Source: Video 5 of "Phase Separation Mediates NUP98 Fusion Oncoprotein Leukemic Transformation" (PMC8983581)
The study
NUP98-HOXA9 is a leukemia-associated fusion of the disordered, FG motif-rich N-terminal region of NUP98 with the DNA-binding homeodomain region of HOXA9. The authors express tagged normal-sequence and mutant versions of the fusion in cells, image them live, and test how its parts affect its behaviour and its effects on blood progenitors.

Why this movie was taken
Much of the imaging was done in HEK293T cells; this movie looks at the unmutated fusion in a cell type more relevant to leukemia. It shows a live primary mouse lineage-negative hematopoietic stem and progenitor cell (from C57Bl/6 bone marrow), transduced with lentivirus, sorted 2 days later and imaged after a further 24 to 48 h. Green is the fusion protein tagged at its N-terminus with monomeric EGFP; no DNA channel is visible. Single panel, spinning disk confocal, 1 s per frame, printed clock (mm:ss) 00:00 to 00:59. The length of the scale bar, and whether frames are single planes or projections, are not stated.

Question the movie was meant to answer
How is the tagged fusion protein distributed in this cell, and does that distribution change over about one minute?

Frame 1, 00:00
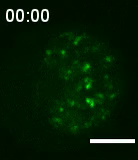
NUP98-HOXA9 joins two parts with different habits. The NUP98 region is disordered and rich in FG motifs, which in the nuclear pore bind one another weakly and many at a time; the HOXA9 homeodomain grips DNA and so brings the fusion to chromatin. In other work, NUP98 fusions gather into nuclear condensates that recruit transcriptional regulators and keep HOX-type self-renewal genes active in blood progenitors. Here a mouse stem or progenitor cell carries the unmutated fusion, and a minute of imaging asks whether it clusters in this leukemia-relevant cell and whether the clusters persist, move or merge.

The fusion is already concentrated in about thirty discrete puncta, scattered through a rounded territory that is probably the nucleus, though no DNA marker confirms it. The puncta fill only about a fifth of that territory and hold roughly a third to a half of its light, so a good part of the signal lies between them, as a diffuse pool or as puncta out of focus. The puncta differ in brightness, and several sit in touching pairs or lobed groups, which could be neighbouring chromatin-anchored assemblies or ones partway through fusing. One side of the territory has few puncta, and its margin dips inward there; a much fainter haze fills the dip and spreads beyond it, probably cytoplasm beside an indented, off-centre nucleus. A single frame cannot show whether the puncta are liquid-like condensates or stable DNA-bound clusters.

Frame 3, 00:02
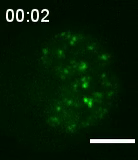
The fusion's clusters hold together and keep their neighbours over these two seconds, while the whole set shifts sideways by roughly the width of one punctum. Nearly every punctum moves the same way, a little further at one end of the territory than the other. That fits the whole nucleus or cell drifting, perhaps with slight rotation, better than clusters diffusing independently; stage drift could add to it. The shared movement is what chromatin-tethered assemblies would show, although condensates in a crowded nucleus could also barely change places in so short a time.

The brightest lobed group stays lobed, and the elongated cluster near the nuclear edge now resolves into two touching spots. This gives no sign of fusion, and the apparent separation may come from a small tilt or focus change rather than a split. Likewise, a faint punctum nearby has sharpened while some on the opposite margin have dimmed, probably by passing through the focal plane rather than by gaining or losing protein.

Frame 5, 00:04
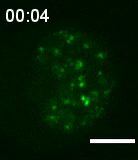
The fusion's clusters keep drifting together in the same direction as before, again by a little under one punctum width, and the drift is shared between both one-second steps. Steady, common movement still points to the nucleus, the cell or the stage moving. Once it is discounted, neighbouring clusters shift relative to one another by only a fraction of a punctum, about what noise and blur allow, so any free wandering is slight on this timescale. Chromatin attachment through the homeodomain would probably restrain them this way, as could a crowded nucleoplasm.

Two close pairs, the brightest one and another near the nuclear edge, remain two-lobed, with no rounding into one body. Small liquid droplets in true contact can merge within seconds, so these pairs may be separately anchored, viscous, or simply at different depths. One faint cluster at the opposite margin looks more compact than before, but flicker or focus could explain that as readily as coalescence.

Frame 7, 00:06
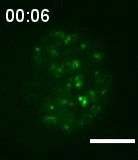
The fusion's clusters are still carried along together rather than wandering or merging, but the territory no longer moves as a rigid body. Clusters at the middle and at the end nearer the top pair shift by roughly a punctum width over two seconds, while those at the opposite end move about half that or less. There is little of the matching crosswise motion that simple in-plane turning should give, so the nucleus may be shearing or rolling slightly; this qualifies the rotation I suggested earlier. Stage drift alone would not produce such a gradient. The smooth gradient between neighbours fits assemblies embedded in, or tethered to, chromatin that deforms with its nucleus.

The brightest pair stays two-lobed with nearly unchanged spacing, now after six seconds, which weakens the idea of a fast liquid merger here. The large central cluster looks rounder and a punctum at the slow end looks sharper; a roll could change their focus, so internal rearrangement is only a possibility.

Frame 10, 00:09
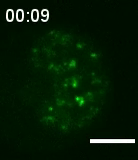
The nucleus is probably still rolling or deforming slightly, carrying its fusion clusters in and out of focus. Several puncta at the end farthest from the brightest pair blur into a dim haze after 00:07 and stay dim. Over the same seconds, a cluster near the adjacent nuclear margin becomes more compact and a smaller central one sharpens. Bleaching alone would not give this regional pattern; local dissolution is possible, but a tilt explains both halves more simply.

Most clusters travel about one punctum width, most of it in the first second or two, so the drift seems to be slowing. The laggards now lie mainly toward the sparse side, while a punctum at the formerly slow end keeps pace, so the gradient I described at 00:06 is not simply end to end.

The brightest pair remains lobed at nearly constant spacing. The cluster beside it narrows into one elongated body as its outer lobe fades, which could be compaction but is equally explained by focus. No merger is clear, so restraint by chromatin or slow, viscous material remains plausible.

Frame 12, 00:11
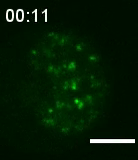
The fusion's clusters stay embedded in a nucleus that has changed course: nearly all now move lengthwise, toward the end that holds the brightest pair, by about two-thirds of a punctum width, while the earlier sideways drift almost stops. Most of the lengthwise travel comes in the second after 00:10, so the nucleus or cell was jolted along rather than carried at a steady rate. Clusters on the sparse side travel somewhat less than those on the opposite margin, while the two ends show little crosswise motion, which leaves room for a slight roll or deformation.

At the end that had faded, one hazy cluster regains a brighter core and a punctum at the nearby margin sharpens, while the small central spot that had just sharpened becomes diffuse again. Such reversals within seconds fit assemblies passing through focus better than lasting dissolution, although noise contributes.

The brightest pair keeps its two lobes and spacing after eleven seconds, and no neighbours merge. That persistence suggests separate anchoring or slow, viscous material, but cannot tell them apart.

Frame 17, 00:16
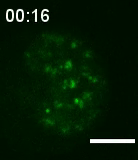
The nucleus now appears to be turning in the plane, carrying its NUP98-HOXA9 clusters with it. The end farthest from the brightest pair swings sideways by about one punctum width, mostly after 00:13, while the brightest pair stays nearly still. Clusters on the two flanks shift in opposite directions along the nuclear length. This is the crosswise motion I found missing at 00:06 and 00:11, so a few degrees of turning now fits better than shear alone. Whether the nucleus or the whole cell turns cannot be seen.

Some tilt probably accompanies it: puncta at the swinging end blur into haze by about 00:14 and two marginal ones fade by 00:16, as a hazy patch on one flank resolves into a short chain. Local dissolution and assembly are possible, but the clusters involved are moving with the nucleus.

The brightest pair remains two-lobed and the central cluster keeps its neighbour. Keeping their arrangement through the turn suggests clusters held by chromatin or a dense nucleoplasm.

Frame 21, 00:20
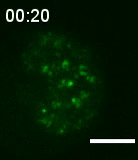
The nucleus has largely stopped turning and again carries its NUP98-HOXA9 clusters sideways in a common drift. Most move about three-quarters to one punctum width, those at the end farthest from the brightest pair slightly more, with no clear opposite motion on the two flanks. Tilt probably continues: two puncta near the margin of that far end fade, one by 00:19 and the other by 00:20, while just beyond them on the same flank two stacked clusters emerge from haze after 00:18. Local disassembly and growth remain possible, but neighbouring losses and gains on a moving nucleus suggest a shifting focal slice.

A small satellite of a large cluster keeps its spacing through 00:19, then vanishes at 00:20. It does not visibly approach first, so merger is poorly supported. Another central cluster becomes rounder, through compaction or focus, but stays separate from its neighbour. The brightest pair's lobes are less sharply divided, yet the pair has not rounded up.

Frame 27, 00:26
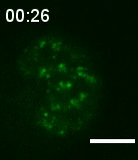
The nucleus resumes turning in its plane after the pause at 00:20, by roughly three degrees and in the same sense as before, and carries its NUP98-HOXA9 clusters with it. Clusters in its far half move one way while those at the opposite end on the sparse flank move the other, and sparse-flank clusters travel lengthwise as the opposite margin barely moves. Those crossed displacements fit turning plus a little drift; whether the whole cell turns remains unseen.

The two clusters at the far end sharpen from haze between 00:21 and 00:26, while a punctum beside them fades. That recovery strengthens focus over lasting dissolution, although some reassembly is possible. A dark gap, perhaps a nucleolus, becomes clearer beneath them.

The formerly brightest pair loses nearly half its peak signal and looks ragged, without rounding up, while the central pair stays separate and brighter. A small satellite on the sparse flank keeps its spacing from its larger neighbour throughout. The lower stacked cluster extends toward its marginal neighbour, but apparent contact is not fusion.

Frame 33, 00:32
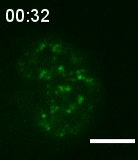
The formerly brightest pair of NUP98-HOXA9 clusters is lost in these seconds. Its brighter lobe fades away by about 00:29, leaving a dim remnant, while a new spot appears at 00:27 to 00:28 some two punctum widths away and brightens to become the sharpest member of the lower row. The two coexist dimly at 00:27 instead of one moving into the other, so a change of depth that exposes a neighbouring cluster is likelier than travel or fusion; local disassembly and growth remain possible.

The nucleus carries its clusters along its length, away from the far end, by about a third to a full punctum width. It turns on by about two degrees until 00:28, then swings back as far or slightly farther by 00:32, so its rotation has reversed. The two far-end clusters blur by 00:28 and partly recover by 00:32, which also fits a moving focal slice.

A central cluster loses its side lobe and looks compact from 00:28. The central pair stays two-lobed, and the stacked cluster and its marginal neighbour keep separate peaks. This persistence favours anchored or slowly relaxing assemblies over rapid merger.

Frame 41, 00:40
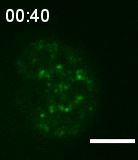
The nucleus carries its NUP98-HOXA9 clusters in another small common drift, about a third of a punctum width over eight seconds, with little sign of further turning. Neighbours largely keep their arrangement, so the assemblies still look embedded in their surroundings.

The two far-end clusters, one of them briefly ring-like around a dim centre, fade mostly after 00:36 and are haze by 00:40. Clusters at the opposite end soften too, while a punctum on the dense-side margin sharpens by 00:33 where there was already haze, and another spot strengthens within the row of clusters in the lower half. Loss at both ends does not fit a simple end-to-end tilt; a depth shift or roll of a curved nucleus fits better, with some bleaching or local exchange possible.

The central pair dims and breaks into ragged specks by 00:40. Defocus or partial dispersal could do this, but it has not rounded into one droplet. The newly linked row keeps separate peaks, so it does not show fusion.

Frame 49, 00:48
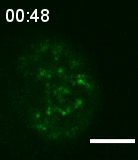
The nucleus turns in its plane by about five degrees, in the opposite sense to its turns before 00:28, and carries its NUP98-HOXA9 clusters with it. So it rocks rather than rotating steadily. The two ends swing in opposite directions by roughly one punctum width, while dense-flank clusters move lengthwise and two on the sparse flank barely shift. These displacements fit one near-rigid turn plus a small lengthwise drift. The sideways swing is gradual, but most lengthwise travel comes after 00:44. Holding the pattern through this turn again suggests clusters embedded in chromatin or a dense nucleoplasm.

One far-end cluster sharpens around 00:43 to 00:45 and then returns to haze, while a small spot beside its neighbour emerges and the isolated punctum on the lower dense-side margin is lost by 00:43. The central pair shows distinct peaks again around 00:43 to 00:45, then spreads into a ragged arch by 00:47. Its temporary recovery makes focus the simplest explanation for its earlier break-up, although local exchange is possible.

The lower stacked cluster and its marginal neighbour end closer together and joined by signal, more than rotation alone would give. Two peaks persist, so tilt or partial contact is likelier than completed fusion.

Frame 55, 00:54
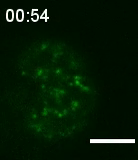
The nucleus carries its NUP98-HOXA9 clusters mostly in a common drift toward the sparse flank, with about two degrees of further turning. Clusters in the lower half move nearly one punctum width, mostly after 00:50, while those at the far end barely move. Dense-flank clusters also travel slightly more lengthwise than sparse-flank ones, as a turn predicts.

The lower stacked cluster and its marginal neighbour, joined by signal at 00:48, show two clearly separate peaks that are farther apart by 00:54. This reversal argues against completed fusion; shifting depth or brief contact without coalescence could explain it. The row of lower clusters also keeps separate peaks.

One far-end cluster condenses from haze as the small spot beside its neighbour fades. An isolated punctum emerges at the sparse margin from about 00:50, on the opposite side of the nucleus from the one lost by 00:43, so it is a different assembly. It may have come into focus or newly formed. The central pair stays ragged, so partial dispersal is still open.

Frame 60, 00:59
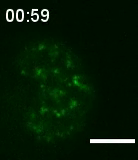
The nucleus carries its NUP98-HOXA9 clusters in one last common drift toward the sparse flank, about a third to half a punctum width, mostly between 00:55 and 00:57, with little sign of further turning. A cluster near the dense-side margin of the far end travels farther and sharpens from haze after 00:56, while a lone punctum low on the sparse flank blurs. Focus or slight deformation explains both, though local exchange remains possible.

The marginal neighbour of the lower stacked cluster fades to a tail by 00:57 without clearly approaching it, so it more likely loses focus or protein than fuses. The lower row keeps separate peaks, and the central pair stays ragged.

Over the minute, then, the fusion remains clustered in this progenitor cell, but the visible set of clusters does not stay the same. Neighbours hold their arrangement from second to second and no clear merger occurs, yet only about a quarter of the opening puncta can be followed to the end; others, including the brightest pair, are lost and new ones appear. A nucleus rolling through the focal slice probably explains most of this replacement, though real loss and assembly cannot be excluded. Chromatin anchoring probably contributes to the shared movement, but slow condensates in a crowded nucleoplasm would look similar, and protein could still exchange unseen within stable puncta.

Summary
NUP98-HOXA9 joins a self-associating FG-rich region to a homeodomain that binds DNA. In other work, NUP98 fusions form nuclear condensates that recruit transcriptional regulators and sustain HOX-type programmes. In this progenitor, the fusion sits in about thirty puncta above a diffuse or out-of-focus signal at 00:00, within a territory that is probably an indented nucleus with faint cytoplasm beside it, and stays clustered to 00:59.

The clusters travel mostly together: a fast sideways drift to about 00:07, a lengthwise shift near 00:11, turning one way between 00:11 and 00:16 and again from 00:20 to 00:28, then back the other way by 00:32 and, by about five degrees, from 00:40 to 00:48. Neighbours keep their arrangement over a few seconds, as expected if chromatin or a dense nucleoplasm holds them. Over the whole minute the visible set is largely replaced: only about a quarter of the opening puncta can be followed to the end. The brightest pair dims from about 00:15 and is lost by about 00:29 as a new spot appears beside it. The central pair breaks up by 00:40, regains peaks around 00:44, then spreads. Many of these changes are reversible and cluster by region, so changing focus probably explains much of them, although local exchange is possible. Total signal also falls by about a fifth, probably through bleaching and loss from focus. Close neighbours never clearly merge; one pair linked by signal at 00:48 is separate again by 00:54.

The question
The movie answers this partly. It shows clearly that the tagged fusion is concentrated in many discrete puncta of unequal brightness, and that a punctate distribution persists for a minute (00:00, 00:20, 00:40, 00:59). The puncta hold only about a third to a half of the light in the territory; the rest is diffuse or out of focus. The pattern shifts and turns as a unit from second to second, without clear fusion, but its members change across the minute. Whether individual clusters form, dissolve or lose protein is unresolved, because they fade and appear (00:20, 00:28, 00:40) while the nucleus moves through focus. Nuclear location is probable, not proven, without a DNA marker. One cell cannot show how typical this is, and shared movement neither establishes nor excludes liquid-like behaviour or rapid molecular exchange; in other work, recovery after bleaching showed NUP98-HOXA9 droplets to be liquid-like [PMC11423334].

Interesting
1. Clusters border signal-poor gaps, including one inside the curved lower row at 00:40 and 00:59. The fusion may be excluded from nucleoli or compact chromatin; in HeLa cells, NUP98-HOXA9 dots often sit beside DNA-dense heterochromatin [PMC4718815]. Confidence is moderate for the gaps, low for their identity. Test: image with a DNA dye and a nucleolar marker.

2. The pattern rocks: it turns one way until about 00:28, roughly ten degrees in all, and then back by more than half of that. The nucleus could be turning inside the cell, or a loosely attached cell could be rolling. On the dense flank the signal edge moves with the nucleus and leaves no cytoplasm-like haze behind, which slightly favours movement of the whole cell. Confidence is fairly high for the turning and its reversal, low for cause. Test: label membrane and chromatin, take fast volumes, and perturb microtubules or dynein.

3. Close clusters resist merging: the stacked cluster and its marginal neighbour, joined by signal at 00:48, separate by 00:54. In the same study's HEK293T movie of the DNA-binding mutant, two touching droplets round into one within about nine seconds. Separate chromatin anchors or slow material could prevent coalescence here, or the contact may only be overlap in depth; the cell types and droplet sizes also differ. Confidence is low to moderate. Test: track in 3D, measure recovery after bleaching, and compare DNA-binding and FG-motif mutants in these progenitors.

